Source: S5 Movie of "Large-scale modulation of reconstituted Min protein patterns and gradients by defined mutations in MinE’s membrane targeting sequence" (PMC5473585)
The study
The authors rebuild the E. coli Min system from purified proteins, on flat supported lipid bilayers and in cell-shaped PDMS microcompartments, and test what MinE's membrane targeting sequence does. MinD binds the membrane in an ATP-dependent way; MinE stimulates MinD's ATPase, which releases MinD from the membrane.

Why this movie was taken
It is one of a set filmed in membrane-coated, rod-shaped compartments with wild-type or mutant MinE. Here MinE carries L3E, one hydrophobic residue of the targeting sequence replaced by glutamate to disrupt its amphipathicity. There are no living cells; the rod is an artificial chamber (35 µm long, 10 µm wide, 10 µm deep; it can look smaller in lower focal planes). 1 µM MinD, of which 20% is eGFP-MinD, 1 µM MinE L3E (concentrations before buffer was reduced), with ATP. Single-channel confocal time-lapse in greyscale: signal is eGFP-MinD; MinE is not shown. One panel, 121 frames over 4 min (about 2 s per frame, inferred). Scale bar 5 µm.

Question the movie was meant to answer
How is MinD distributed in the compartment over time with this MinE mutant, and does the distribution change in any regular way?

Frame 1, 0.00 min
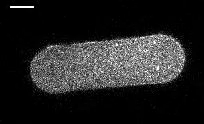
The system is a Min oscillator stripped to its parts: MinD, MinE, ATP and a lipid bilayer lining a rod-shaped chamber about ten times longer than an E. coli cell. ATP-bound MinD dimerises and inserts its amphipathic helix into the membrane, where it recruits more MinD and MinE. MinE triggers ATP hydrolysis, MinD falls off, and it must exchange nucleotide before rebinding. With wild-type MinE, other reconstitutions show this cycle sending MinD from pole to pole. MinE's targeting sequence normally lets it hold on to the membrane as well, and L3E puts a charge in that hydrophobic face. The experiment asks whether MinE that should anchor poorly can still organise MinD in a confined space.

At the start, MinD is unevenly distributed, though only modestly. eGFP-MinD is present throughout the rod, but more abundant from the middle to one pole (call it pole B) than at the opposite pole A, nearer the scale bar. No sharp membrane rim stands out, so much of the signal may be MinD in solution, or on membrane at the chamber floor if the focal plane is low. The gradient could be one phase of an oscillation, a passing wave or a static bias; a single frame cannot say which.

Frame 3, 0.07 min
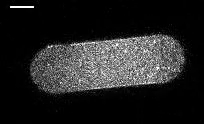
MinD is being released from pole B, so its distribution is changing within seconds. At the start, the cap of pole B was among the richest regions. Its outermost few micrometres then begin to dim, and by now they are clearly depleted. The middle of the rod has gained eGFP-MinD while pole A stays low, so the MinD-rich zone has shifted inward from B. This argues against a static bias, though four seconds cannot separate an oscillation from a wave.

A rim along the side walls at mid-rod is now sharper, which suggests that at least part of the gain there is membrane-bound MinD. The likely cause is that MinE L3E has built up relative to MinD at pole B and is driving ATP hydrolysis faster than MinD can rebind. The freed MinD would diffuse, exchange ADP for ATP and rebind farther along. MinE is unseen, so this is inferred, but it would mean the weakened anchor still permits local MinD release.

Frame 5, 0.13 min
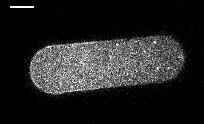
MinD has now largely switched ends: it is attaching to the membrane at pole A while release spreads from pole B through much of that half. Attachment advances in order, with the membrane rim first extending along the side walls to the shoulders of pole A and then, about two seconds later, closing around its cap. Depletion follows from behind, so the MinD-rich zone has moved roughly 10 µm in four seconds.

Individual proteins need not travel with this zone. Probably MinD rebinds cooperatively ahead while MinE L3E drives hydrolysis behind, and MinD freed near B can diffuse through solution fast enough to supply A. The rim at A shows that membrane binding contributes to the gain there. Contrast is still modest, with substantial MinD remaining toward B, including a few persistent bright spots that may be aggregates.

One B-to-A transfer fits either a pole-to-pole oscillation or a one-way wave; what happens next at A will distinguish them.

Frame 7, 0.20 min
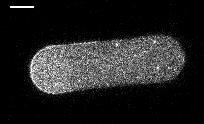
MinD is now being confined to pole A, as release from the membrane catches up with attachment. The membrane-bound rim around A's cap becomes continuous and sharper, while the side walls behind it lose MinD. One wall clears from mid-rod to near A's shoulder within four seconds, while the other keeps a faint, patchy rim farther back. The interior around mid-rod dims as well, leaving the richest zone in roughly the last quarter of the rod.

The trailing edge is thus advancing into a zone whose front has run out of fresh membrane. MinE L3E is probably concentrating where MinD is oldest and triggering hydrolysis there, while released MinD can still rebind at the cap.

Pole B has stopped getting visibly poorer and shows perhaps a trace of rim at its tip, but this is too close to the noise to call rebinding. If the cycle is an oscillation, A's cap should empty next while B refills.

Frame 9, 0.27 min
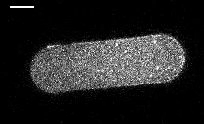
MinD has switched back to pole B and mid-rod, so its distribution can recur, at about 16 s after a similar starting state. Release reaches A's cap first as a patchier rim, and two seconds later almost all of it is gone except a short stretch at one shoulder. That stretch was equally bright when A was empty at the start, so it is more likely MinD stuck at that spot than a last remnant waiting for MinE L3E. B's cap regains its rim while A still holds some, and binding is then evident along both side walls from B toward mid-rod. This order, tip first, suggests MinD freed at A reaches B through solution, rather than a bound zone creeping back along the wall.

The earlier test was too loose: A emptying while B refills fits a pole-to-pole oscillation, but also a new wave starting at B. If B's tip empties first again, repeated B-to-A waves are favoured; if the zone shrinks toward B, an oscillation is. Either way, L3E has not abolished MinE-driven release.

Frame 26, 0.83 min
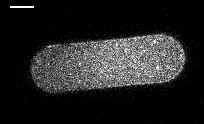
MinD keeps cycling at about 16 s, and the order along the rod has begun to shift. In the first cycle B's tip lost MinD well before mid-rod. In the next, near 0.37 min, the whole B half lost it almost at once. In the latest, B's tip is last by about two seconds, as a faint rim lingers there after the region behind it has dimmed. MinD also reappears at mid-rod slightly before B's tip, while A's cap is still occupied.

The two transfers differ. Toward A, the MinD-rich zone still moves in sequence: release passes mid-rod at about 0.64 min, then the A side, and reaches A's cap at about 0.79 min. Toward B, roughly two thirds of the rod fills nearly together. This is therefore a mixture of a wave moving toward A and a pole-to-pole exchange, between a long B zone and a short, sharp A zone.

Probably MinD released at A rebinds across the B half because MinE L3E is scarce there, while the ordered advance toward A reflects MinE L3E gathering behind the zone. L3E therefore still supports a regular cycle, so either its residual membrane binding suffices or strong anchoring is dispensable. The fixed bright spots do not take part, supporting aggregates.

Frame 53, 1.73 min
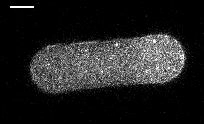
MinD's direction of travel has reversed, from B-to-A at the start to A-to-B now, through several intermediate cycles. From about 0.9 to 1.5 min mid-rod leads: MinD binds there first, then fills B's cap with a delay that grows from about two to five seconds, while A's half fills about 10 s after mid-rod. By 0.93 min MinD gains across A's half while B's cap is still rimmed and the region between is poor, so MinD released elsewhere probably reaches A through solution.

In the latest cycle one connected zone crosses the whole rod. A's cap is rich at 1.53 min, mid-rod is the richest region at 1.60 to 1.63 min with both caps poor, and B is rich with a sharp rim by 1.70 min. The compact zone is now at B, so that asymmetry is not a fixed property of A.

The reversal is gradual because mid-rod has been cycling slightly faster, about every 15.5 s, than either cap, about every 16.5 to 17 s. Mid-rod thus gained on the caps until it joined the next A zone rather than the previous one. Why it runs faster is not visible; perhaps the caps, walled on three sides, retain MinE L3E longer. In other artificial cells with wild-type MinE, Min patterns can also switch between standing and travelling modes (PMC9177070), so this need not be peculiar to L3E. MinD's supply of ATP and MinE L3E's ability to stimulate release appear intact.

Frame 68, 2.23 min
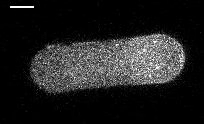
MinD still moves from the A side toward B, so the reversal has lasted for the cycles since, though the A half now behaves more as a unit. While B's cap is still occupied, MinD rises almost together from A's cap to the A side of mid-rod, within about two seconds. The zone then sweeps on: release moves from A's half through mid-rod, A empties behind it, and B's tip fills last, some eight seconds after A. The cycle is therefore part exchange between poles and part A-to-B wave, with a period of about 16 s.

This arrangement mirrors the opening one, in which the B half filled together and the zone swept on to A. The strength of the swing has moved with it: A's cap now peaks nearly a fifth lower than in the first cycles, while B's cap empties more deeply. Neither ATP nor active MinE L3E need be limiting, because the loss at one end is matched by a gain at the other.

Probably MinD freed at B binds across the A half because MinE L3E is scarce there, while a faint rim lingers at B. That would need MinE L3E to persist locally despite its weakened anchor. In Min models MinE may do so by staying on the membrane or rapidly rebinding MinD (PMC6803595), but MinE is unseen here.

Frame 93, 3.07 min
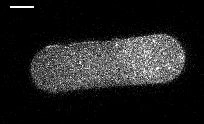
MinD keeps the A-to-B organisation, now as a stable pole-to-pole exchange with a directional bias. It is back in the B half about three cycles later, and the latest cycle again took about 16 s. The rich and poor halves differ about as much as before, so neither the ATP supply nor the proteins seem to be running down, and L3E supports a stable rhythm rather than a decaying transient.

The two transfers are unequal. MinD binds on the A side of mid-rod while B's cap is still occupied, leaving the rod briefly almost even, and A's cap gains its rim only about two seconds later, as B empties. On the return the zone instead moves in order: MinD gains just beyond mid-rod on the B side while A still has its rim, then over about five seconds extends to B's tip. Mid-rod thus leads each cap, but only the transfer toward B looks like an advancing front, probably because MinE L3E trails the zone in that direction.

The emptied half keeps substantial eGFP-MinD, probably a large dissolved pool in this deep chamber that can feed either end. Fixed spots near B stay bright as MinD around them detaches, further supporting aggregates.

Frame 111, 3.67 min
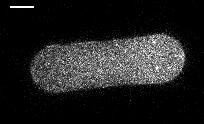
MinD is still exchanging between the poles with the zone sweeping from A toward B, and its organisation has not visibly changed. A matching B-rich state has returned after two cycles of about 17 s, so neither MinD's ATP supply nor MinE L3E's activity seems to be running down. The two halves look more alike now than at 3.07 min, but the system is not weakening: two seconds earlier MinD was concentrated in B much as before, and it is already regaining the A side of mid-rod at the start of the next transfer.

The last cycle again shows MinD rebinding from mid-rod outward, before B has emptied on the way out and while A's cap keeps its rim on the return. The A and B sides of mid-rod gain in opposite transfers, and the stretch between them swings least, by about a fifth of its mean compared with about three fifths at the caps. In living *E. coli*, MinD averaged over time is lowest at midcell, which lets division occur there, and wild-type proteins in similar chambers reproduce that minimum (PMC4215534). Here, averaged over the movie so far, MinD is as abundant at mid-rod as anywhere and declines only toward the ends, so this pattern would not mark the middle. Weakened MinE anchoring could be the reason, but so could the large dissolved pool.

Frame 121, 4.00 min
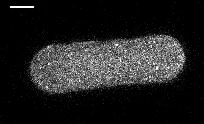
MinD completed another full cycle and is starting the next transfer, so the oscillation persists to the end of the movie. From its B-rich state, MinD gained first on the A side of mid-rod and toward A while B still kept a rim. B then emptied as A's rim formed. On the return the zone again passed through mid-rod while A's cap stayed rimmed, and B's half and cap followed in order.

The final near-even distribution is a handover, not a loss of pattern: four seconds earlier MinD was clearly concentrated in B, whose cap still holds part of its rim.

MinD made roughly 14 cycles in four minutes, about 17 s each. MinE L3E therefore sustains a regular rhythm, while the direction of travel is less fixed: the zone swept toward A in the first cycles and has swept toward B since about 1.5 min. The timing of release is evidently robust to the mutation, whereas the choice of direction seems only weakly held. Probably residual membrane contact, or repeated rebinding to MinD, is enough to delay MinD's return to a vacated region. Nothing in this movie alone shows how far the mutation changed contrast or period.

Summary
MinD and MinE L3E, fuelled by ATP, form a self-sustaining membrane oscillator. MinD-ATP binds cooperatively, MinE triggers hydrolysis and release, and freed MinD must exchange nucleotide before rebinding, probably where MinE is scarce. MinD started enriched from mid-rod to pole B (0.00 min). It left B's tip within seconds, swept to pole A, where it was concentrated with a sharp membrane rim (0.20 min), then returned to B by 0.27 min.

A's cap filled 14 times, from about 0.20 to 3.80 min, with a mean period near 17 s and no missed cycle. The direction of travel reversed. In the first cycles MinD left the B half in sequence toward A. From about 0.9 to 1.5 min mid-rod led, with MinD then filling first B's cap and later A's. In the cycle from 1.53 to 1.70 min one zone crossed the rod from A to B, and later cycles kept that bias: the A half filled almost together, then the zone swept to B's tip. The near-even state at 4.00 min is a handover. A's cap peaks became nearly a fifth dimmer around the reversal while B's cap emptied more deeply, so the swing shifted between ends rather than simply fading.

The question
MinD redistributes along the compartment regularly, with a period of about 17 s for the full four minutes. The movie answers this clearly. The pattern is neither a pure pole-to-pole oscillation nor a pure wave: MinD alternates between the ends, but one transfer in each cycle advances as a front, first toward A and later toward B. Enrichment is moderate, since the poor half keeps substantial eGFP-MinD. Averaged over time, MinD has no minimum at mid-rod.

L3E therefore does not abolish MinE-driven patterning, but the chamber differs from its wild-type counterpart in the same study. There MinD alternates between the poles about every 130 s, with stronger contrast and a clear mid-rod minimum. These are single chambers, protein concentrations may have shifted when buffer was reduced, and the same mutant in another chamber showed pole-to-pole dynamics of about 70 s. The movie cannot say why: MinE is unseen and residual anchoring was not measured.

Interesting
1. MinD's direction of travel reversed gradually, while the rhythm hardly changed. Mid-rod cycled about every 15.5 s and the caps about every 16.5 to 17 s, so mid-rod gained on the caps and by about 1.6 min had completed one more cycle than A's cap. I am confident of the reversal, fairly sure of the unequal pace, and unsure of its cause. Local differences in MinE L3E, membrane or shape could produce it. Labelled MinE and repeated chambers of different lengths would test this.

2. MinD's swing at A's cap weakened as the one at B's cap strengthened, while total signal fell only about 5% over the movie. Bleaching alone does not explain that, though it may add to the slow later dimming at A. I am fairly sure. Longer recordings at several laser doses would show whether the arrangement is stable or reverses again.

3. MinD stays abundant at mid-rod on average, unlike with wild-type MinE, so this pattern would not mark a division site. I am fairly sure of the profile, less sure that L3E causes it, since dissolved MinD and out-of-focus membrane add to the signal. Z-stacks, shallower chambers and many chambers of each MinE variant would separate these.

